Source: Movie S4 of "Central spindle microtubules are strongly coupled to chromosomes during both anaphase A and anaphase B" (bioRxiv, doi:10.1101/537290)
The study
The authors use live imaging, photobleaching or photoconversion, laser ablation and electron tomography to study microtubules lying between separating chromosomes in human mitotic spindles and in C. elegans mitotic and female meiotic spindles.

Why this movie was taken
It shows a C. elegans embryo in its first mitotic division after RNAi by feeding against gpr-1/2, whose products earlier work linked to the cortical forces that pull on the spindle. It is the treated counterpart of a wildtype movie; nothing is cut or bleached. Microtubules are green (GFP::tubulin) and chromosomes magenta (mCherry::histone). Spinning disk confocal, single z-plane, one panel. The printed clock runs from 0 to 200 s over 101 frames, about 2 s apart; in the matching figure, time zero is the onset of anaphase. Image size 48 × 36 µm; no scale bar is described.

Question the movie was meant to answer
How do the chromosomes and the spindle poles behave during anaphase when GPR-1/2 is knocked down?

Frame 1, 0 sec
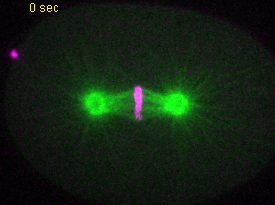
The one-cell C. elegans embryo is poised at the brink of anaphase, its chromosomes still held in a single metaphase plate midway between two centrosomes. Histone marks one compact bar about 6 µm long with no gap between sisters, so cohesin is either intact or only just being cut. Tubulin is densest around the centrosomes, which sit roughly 14 µm apart; the hollow centre in one is probably the centriole and pericentriolar material, surrounded by nucleated microtubules. Fainter bundles run from each pole to the plate, and sparse astral microtubules reach into the cytoplasm. The histone spot at the embryo's edge is probably a polar body, which would make that end anterior.

In wildtype embryos, GPR-1/2 works with Gα and LIN-5 to anchor dynein at the cortex, where it pulls on astral microtubules. In anaphase this drags the poles apart, more strongly toward the posterior, and sets the spindle rocking. The chromosomes must also separate, and pole motion could account for much of that distance. Depleting GPR-1/2 should weaken the outside pull, revealing whether sisters can still part, perhaps pushed by microtubules between them or drawn toward the poles. A single frame cannot yet show how complete the depletion is.

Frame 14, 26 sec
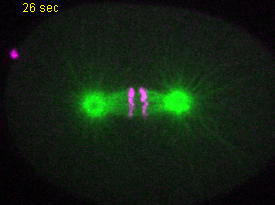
The sister chromatids have separated while the spindle poles have hardly moved. Separase has presumably cut cohesin: the histone plate thickens by 4 s, is two bars by 8 s, and the sister sets stay nearly parallel as their gap opens steadily to about 2 µm. The centrosomes gain only about 0.4 µm, reaching roughly 14.5 µm apart, with a slight tilt and no rocking. That fits weakened cortical pulling and suggests an effective knockdown, though astral microtubules still reach into the cytoplasm.

Pole motion therefore cannot account for most of this separation; each chromatid set has come some 0.7 to 1 µm closer to its pole. The force must arise largely within the spindle. Faint tubulin signal lies between the sisters, so microtubules there could be pushing them outward, probably by sliding or growth. Shortening of the connections to the poles, or changes in the centrosomes themselves, would give the same motion, and this frame cannot separate them.

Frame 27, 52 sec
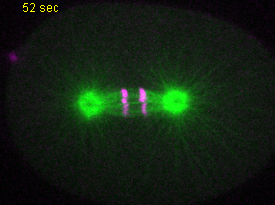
The sister chromatids keep separating, but more slowly, and the internal spindle is still doing most of the work. The gap between them grows from about 2.2 to 3.2 µm, roughly half the gain of the first 26 s. The centrosomes part by only 0.2–0.3 µm, to about 14.6 µm, and each chromatid set comes roughly 0.4 µm closer to its pole. Pole motion thus accounts for about the same share as before, a fifth to a quarter.

Microtubules now form visible fibres between the sisters, including a thin one bridging the gap near mid-spindle. That makes a continuous mechanical link plausible: antiparallel microtubules, probably bundled by proteins such as SPD-1/PRC1, could slide or grow to push the chromatids, and through them the poles. A passive tether would look the same.

The spindle does not rock, and instead of moving posteriorly it shifts about 0.6 µm toward the presumed anterior while the embryo outline stays put. The normal posterior-biased pull is therefore not evident, even though the asters remain well populated with microtubules, so weak cortical pulling remains likelier than missing astral microtubules. Cytoplasmic flow or a small leftover force imbalance could move the whole spindle.

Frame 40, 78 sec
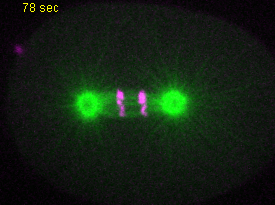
The sister chromatids keep separating while pole separation has stalled, so essentially all of this step comes from within the spindle. The gap grows steadily from about 3.2 to 3.9 µm, more slowly than before. The centrosomes stay about 14.6–14.7 µm apart, and both chromatid sets come roughly 0.2–0.4 µm closer to their poles.

If the midzone microtubules were pushing on rigid half-spindles, the poles should have moved apart too. The chromosome-to-pole connections must instead be shortening, either through depolymerisation that pulls the chromatids or by yielding as chromatids are pushed outward while cytoplasmic drag on the asters probably holds the poles back. In other work on GPR-1/2-depleted zygotes, chromatids likewise keep moving poleward, which needs the depolymerising kinesin KLP-7 (PMC12621997), so depolymerisation is a serious candidate here.

Tubulin fibres still span the gap, and the sister sets stay parallel despite a slight shared tilt, so force is probably spread along the holocentric chromosomes. The spindle drifts another 0.3 µm anteriorly as a whole. Rocking and posterior displacement are still absent, consistent with weak cortical pulling.

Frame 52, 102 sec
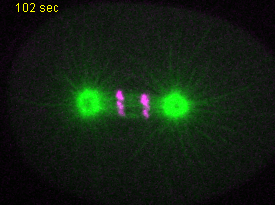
The sister chromatids still creep apart, now with poles and chromosome-to-pole shortening contributing about equally. The gap widens from about 3.9 to 4.4 µm, while the centrosomes part by about 0.3 µm, to just under 15 µm. Each chromatid set comes only 0.1–0.2 µm closer to its pole, so that shortening is slowing. The pole stall at 78 s was therefore a pause rather than lasting uncoupling.

Tubulin fibres still bridge the sisters as the gap grows. If they are not simply stretching, they must be sliding or lengthening, and could be pushing the whole half-spindles gently apart.

The spindle turns by about 3°, reversing its earlier 2° tilt, and the sister sets are carried with it, suggesting a mechanically linked unit, although their bars rotate less than the spindle axis. This slow turn is not wildtype-like rocking. The anterior aster looks denser while the posterior one hardly changes; single microtubules already reached far into the cytoplasm earlier, so the anterior pole may simply be entering the focal plane, as the polar body fades out of it. Well-populated asters without strong pole movement again favour weak cortical pulling.

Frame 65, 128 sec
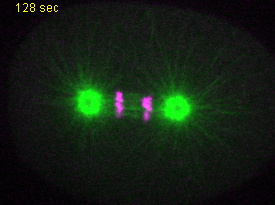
The sister chromatids part at an even pace through this interval, about 1.2 µm per minute, and the poles now supply roughly half of it. Their spacing rises from about 4.4 to 4.9 µm while the poles part by 0.2–0.3 µm, to about 15.2 µm. Both sets still come slightly closer to their poles, by about 0.1–0.2 µm each, so chromosome-to-pole shortening continues but is small.

Several tubulin fibres still span the growing gap. A pushing midzone whose half-spindles yield fits this, but pulling by shortening pole-side microtubules remains possible.

The spindle tilts another 2° or so in the same direction, and the chromatid bars turn even further, catching up with the axis as expected if they are linked to it through microtubules. The posterior set thickens at one end, bulging toward the midzone, so its load may be becoming uneven. In wildtype, microtubule pulling deforms and fractures the centrosomes as mitosis ends (PMC7147112), and in the wildtype companion movie the posterior one is already enlarged and irregular by this time. Here both are still compact and round among plentiful astral microtubules, consistent with weak pulling. No cleavage furrow has formed.

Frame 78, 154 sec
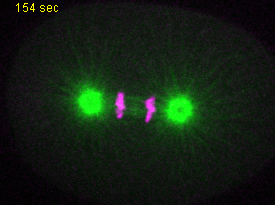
The spindle now lengthens slowly as a unit: the poles and the sister chromatids part by about the same small amount, roughly 0.3 µm each, reaching about 15.5 and 5.2 µm. Each chromatid set stays about 5.1 µm from its pole, so net chromosome-to-pole shortening has stopped within measurement error. Earlier the half-spindles shortened as the sisters separated; now they keep a fixed length, although their tubulin signal has faded. Tubulin fibres still span the midzone, so sliding or growth there could push chromatids and poles apart together, although weak residual cortical pulling would look the same.

The posterior set (if the earlier polar-body assignment holds) no longer stays flat. One end of its bar trails toward the midzone, leaning more than the spindle's further 1–2° tilt explains, while its sister stays nearly straight. Forces along these holocentric chromosomes are therefore probably uneven, perhaps from fewer midzone fibres or a local tether at that end. Neither rocking nor a furrow has appeared.

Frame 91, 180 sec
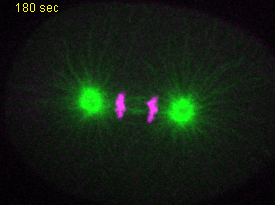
The spindle keeps lengthening slowly as a unit. The poles and the sister chromatids each part by about 0.35 µm, reaching roughly 15.8 and 5.6 µm, while each set stays about 5.1 µm from its pole. A second interval with this pattern strengthens the idea that the half-spindles now keep a fixed length, so separation depends on growth of the region between the chromatids.

Tubulin fibres span that widening gap and look gathered into a few distinct strands, probably bundled antiparallel microtubules that slide or grow, even as the midzone signal as a whole dims. Most of the outward movement is on the presumed posterior side while the embryo outline stays still, so it is real movement within the cell. Slight residual cortical pulling there could cause it, and so could cytoplasmic flow.

The bent end of the posterior chromatid set advances with the rest instead of lagging further, so a fixed tether now seems less likely than a persistent bend or uneven load. The spindle tilts just over 1° more without rocking, and both centrosomes stay compact.

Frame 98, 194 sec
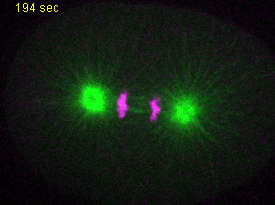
The spindle is still elongating, slowly. Over these 14 s the poles and the sister chromatids each gain a little over 0.1 µm, reaching roughly 15.9–16.0 and 5.7 µm. The sisters now part at about 0.5 µm per minute, down from 0.8 in the previous interval, while the poles slow less. Tubulin strands still bridge the sisters, though more faintly, so the midzone remains a physical link.

Since anaphase onset the poles have parted by only about 2 µm, roughly a third of chromatid separation. Most of the rest came from early shortening of the chromosome-to-pole distance. Sisters can therefore part widely under presumably weak cortical pulling, which is consistent with midzone pushing but not proof of it.

The whole spindle moves about 0.4 µm posteriorly, both poles together, while the embryo outline stays still. It is thus travelling within the cell, through residual posterior pulling or cytoplasmic flow. The posterior centrosome becomes dimmer and patchier; its neighbouring histone signal fades by about a quarter while the anterior set does not, favouring a tilt out of focus, though early centrosome disassembly is possible. No rocking or furrow is visible.

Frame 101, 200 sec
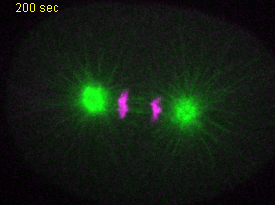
The spindle is still creeping longer at the end of the record. Over these 6 s the sister chromatids gain under 0.1 µm, reaching just under 5.8 µm at about the same slow pace as before. The poles gain 0.15–0.2 µm, to 16.0–16.2 µm, although the blurred posterior centrosome makes that figure uncertain. Tubulin strands still cross between the sisters, but the midzone signal has dropped to about half its level at 78 s, far more than the cytoplasm has dimmed. Thinning of the midzone, dilution as it lengthens, or tilt out of focus could all contribute, so a weakening midzone could be one reason the separation slows; the end of sliding or drag could be others.

The posterior centrosome stays dimmer but compact, without fading further, which gives no added support for disassembly. Astral microtubules still radiate without rocking, and no furrow has formed. In other *C. elegans* work, reducing dynein activity delays furrowing (PMC7401816), so weak pulling may contribute.

Sisters clearly part when cortical pulling is presumably weak. Whether the midzone pushed them remains unproven without cutting it.

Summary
In this first division the spindle separated sister chromatids with presumably weak cortical pulling. At 0 s histone marked one metaphase plate between centrosomes about 14 µm apart. Sisters were distinct by 8 s and about 2.2 µm apart at 26 s, while the poles gained only 0.4 µm. Separation then slowed, reaching 3.2 µm at 52 s and 4.9 µm at 128 s; each chromatid set moved closer to its pole, mostly before about 80 s, and pole separation stalled from 52 to 78 s. By 154–180 s chromosome-to-pole distance held near 5.1 µm, and chromatids and poles parted together. Both were still creeping apart at 200 s, at about 5.8 and 16.0–16.2 µm.

Tubulin strands bridged the sisters from at least 52 s to the end, dimming after about 100 s. Antiparallel sliding or growth there could push the sisters, while pole-side shortening, by depolymerisation or yielding, let them approach the poles. The movie cannot assign force to either. No wildtype-like rocking or furrow appeared.

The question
The sister chromatids separate as nearly parallel sets by almost 5.8 µm, while the poles part by only 2–2.5 µm. Pole motion therefore supplies a third to two-fifths of the separation, and shorter chromosome-to-pole distance supplies the rest. The spindle does not rock; it shifts about 0.9 µm anteriorly by 78 s, then about 1.4 µm posteriorly by 200 s, against a nearly still embryo outline.

The movie answers clearly for this embryo: 0 and 52 s show early separation with little pole motion, 128 s the closer poles, and 154–200 s the slow late elongation. The contribution of GPR-1/2 needs the wildtype companion movie: there the poles part by about 5.5 µm in 200 s, the chromosome-to-pole distance hardly changes, the sisters reach about 6.6 µm and the spindle rocks. Knockdown thus costs more than half of the pole motion but little of the chromatid separation, though this compares one embryo with one, without a measure of knockdown. It does not show whether the midzone pushes or merely connects.

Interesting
1. Half-spindle tubulin fades by about a third between 52 and 128 s, then more slowly, as chromosome-to-pole distance becomes constant. Few microtubules may suffice as a link. I am fairly sure of the fading, since the cytoplasm dims much less, though focus could contribute. Z-stacks and electron tomography would test it; laser cuts would test load-bearing.

2. Chromatid bars shorten from about 6 µm to 4–5 µm, mostly in the first 80 s, and thicken. Chromosomes may be compacting, or gathering as half-spindle fibres converge. I am fairly sure of the shortening, less of the cause, since tilt changes apparent length. 3D histone imaging, with condensin depletion after metaphase, could separate these.

3. The spindle tilts about 2° one way by 26 s, then turns slowly by 9–10° the other way after 52 s, while its anterior shift turns posterior. Residual cortical force or cytoplasmic flow could do both. The motion is clear, its cause speculative. Several embryos with stronger GPR-1/2 or LIN-5 depletion and tracked yolk granules would help.

